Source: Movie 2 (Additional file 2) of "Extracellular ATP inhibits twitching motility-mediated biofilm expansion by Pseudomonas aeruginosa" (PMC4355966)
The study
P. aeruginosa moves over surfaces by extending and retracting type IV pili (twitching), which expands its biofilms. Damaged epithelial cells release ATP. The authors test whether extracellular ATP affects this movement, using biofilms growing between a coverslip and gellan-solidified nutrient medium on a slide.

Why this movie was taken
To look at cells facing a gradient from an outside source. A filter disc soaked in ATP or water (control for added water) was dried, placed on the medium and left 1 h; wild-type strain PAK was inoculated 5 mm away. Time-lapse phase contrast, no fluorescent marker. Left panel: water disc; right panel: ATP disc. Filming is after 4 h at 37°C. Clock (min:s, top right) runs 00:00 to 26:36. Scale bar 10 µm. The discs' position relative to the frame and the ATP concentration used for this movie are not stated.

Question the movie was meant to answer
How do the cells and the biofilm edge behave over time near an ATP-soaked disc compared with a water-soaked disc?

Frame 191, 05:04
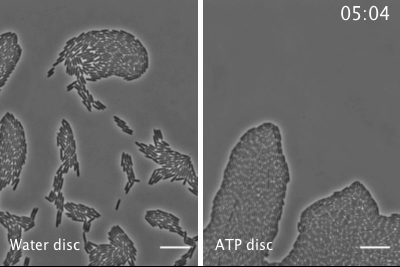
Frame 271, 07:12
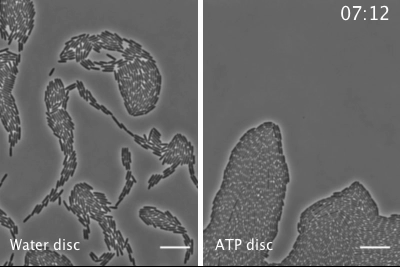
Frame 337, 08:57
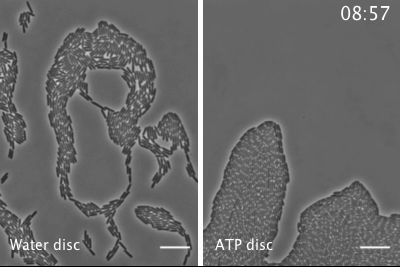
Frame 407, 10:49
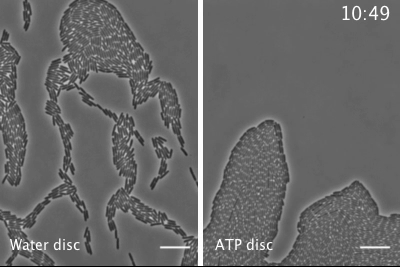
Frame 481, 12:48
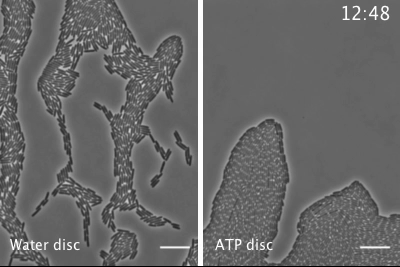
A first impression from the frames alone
A bare island inside the mesh stays uncolonised for over 20 minutes. From about 03:47 to 26:36 the middle of this area, roughly 15 by 20 µm, is empty in every sampled frame. Rods stream at several µm/min along all its sides, and spikes and short columns point toward it. A random raft walk at these speeds should cross it within minutes. Cells therefore seem confined to established routes and do not readily break into the enclosed gel, although outward breakouts do occur. Possible causes are furrow walls, liquid held along trails, or tension keeping the surrounding streams taut.

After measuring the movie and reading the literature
Bacteria skirt a bare patch, reusing recent tracks
In one filmed field of a spreading Pseudomonas colony, a patch of gel ringed by moving streams of cells stayed untouched for 27 minutes, and groups of cells re-entered ground used in the last few minutes far more often than fresh gel, which fits the trail-following already described for this species but does not show what causes it.

The first reader saw a patch of gel in the water-disc panel that stays bare while cells stream around it. That holds for the one island named. Over all decoded frames about 249 µm2 is untouched from frame 143 to the end, and about 190 µm2 from the first frame, at any threshold tried. No value darker than 93 occurs inside, while rods lie at 55-76. The island is gel that the first rafts went around; it was not emptied. It is not fenced in: the rim was gap-free in about 31% of frames.

Does the ground remember? The test came out mixed. Tips facing ground that had been empty for at least about a minute moved onto it in 215 of 673 episodes if cells had used it before, 3 of 76 if it was enclosed fresh gel, and 13 of 172 if it was open fresh gel. Enclosure adds nothing detectable (p = 0.40). But the advantage fades with time. In the first half of the film, used ground empty for 4-8 min was entered in 15 of 96 episodes, and fresh gel in 16 of 148: no difference. In the second half it was 22 of 124 against 0 of 101, and beyond 8 min 6 of 135 against 0 of 101. At the edge of the named island the contrast was only 4 of 39 against 2 of 32. Part of the effect may thus be tips swinging back over ground just left, or fewer rafts late in the film.

The proposed random-walk comparison does not settle it. Small walkers at the measured median speed never spared the core (0 of 100), but broad, weakly persistent ones spared it in up to 44 of 100 runs, and persistence was not measured. Small bare discs of enclosed fresh gel last longest, yet open fresh gel fills almost as fast as used ground.

What is seen is preferential reuse of recently used ground in one field. What is inferred is a cause in the gel. Furrows are the natural candidate, since the same laboratory imaged them under this lattice and artificial furrows confine this species until rafts form, and the source paper names furrow-mediated stigmergy and eDNA. None of these is visible here. Stills in its Figs 4A and 5C show bare gel between trails, without a time course. Movie 1 also keeps holes without ATP, but its cells hardly move.

Verdict: a real observation of a known kind of pattern. I put lasting ground memory at about 60%, lowered from a first estimate of 80% by the tests on long-empty ground.

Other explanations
1) No memory in the ground (~35%): tips swing back over ground they have just left, and cells in attached aligned streams seldom move sideways. For: re-entry falls steeply with time empty, 20.9% at >=64 s, 14.9% at >=128 s, 8.4% at >=240 s, 2.6% at >=480 s; in the first half the contrast is gone beyond 4 min. Against: in the second half it persists at 4-8 min (22 of 124 against 0 of 101) and, marginally, >8 min. Where long-empty ground lies relative to traffic was not matched. 
2) Fewer rafts late: entry to fresh gel fell from 16 of 148 to 0 of 101 episodes after frame 541, so raft passage and not only ground may set island lifetime. 
3) Chance in a random raft walk (~4%): memory-free walkers at 3.3 µm/min left the core bare in 0 of 100 (1.5 µm radius, any persistence) but in 44, 18 and 1 of 100 (4 µm radius; 0.25, 0.5, 2 min persistence); at 1.6 µm/min in 0-81 of 100. Persistence was not measured, so this is not excluded by simulation alone. 
4) Artefact (~1%): against, checks. 
5) Tension in taut streams: not tested; the rim is broken in most frames. Furrow, eDNA or liquid: not separable here.

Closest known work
Nearest: PMC4306409 (opened by passages), same group's review: rafts forge furrows, later cells follow them, furrows 'physically confine cells', AFM of furrows under the lattice. Same species, assay and idea; left as new here are only the lifetime of one island and re-entry counts by ground history, including their decline with time empty. 
PMC5253354 (opened by passages): artificial 5-100 µm furrows confine P. aeruginosa, escape needs vanguard rafts, natural furrows average 0.2 µm deep. Same principle with direct control of topography; not natural islands. 
PMC4881031 (opening of abstract only): stigmergy in Myxococcus xanthus, similar assay. 
PMC10259483 (opening of abstract only): stiffness alters twitching exploration. 
The source paper's ref. 10 was not read; the id I tried was not in the open collection.

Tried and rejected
Went against the reading: long-empty used ground equals fresh gel in the first half, and pooled >=8 min; small contrast at the named island, 4 of 39 against 2 of 32; open fresh discs of 2.5-3.5 µm radius fill almost as fast as used ones; slow or broad, weakly persistent memory-free walkers leave long-lived holes. Rejected: a closed fence of cells (rim closed ~31% of frames); enclosure itself as the cause (enclosed 3 of 76 against open 13 of 172, p = 0.40); threshold artefact. Inconclusive: Movie 1 (density and motion confounded). The 0.5-1.5 µm band was given little weight because of edge jitter.

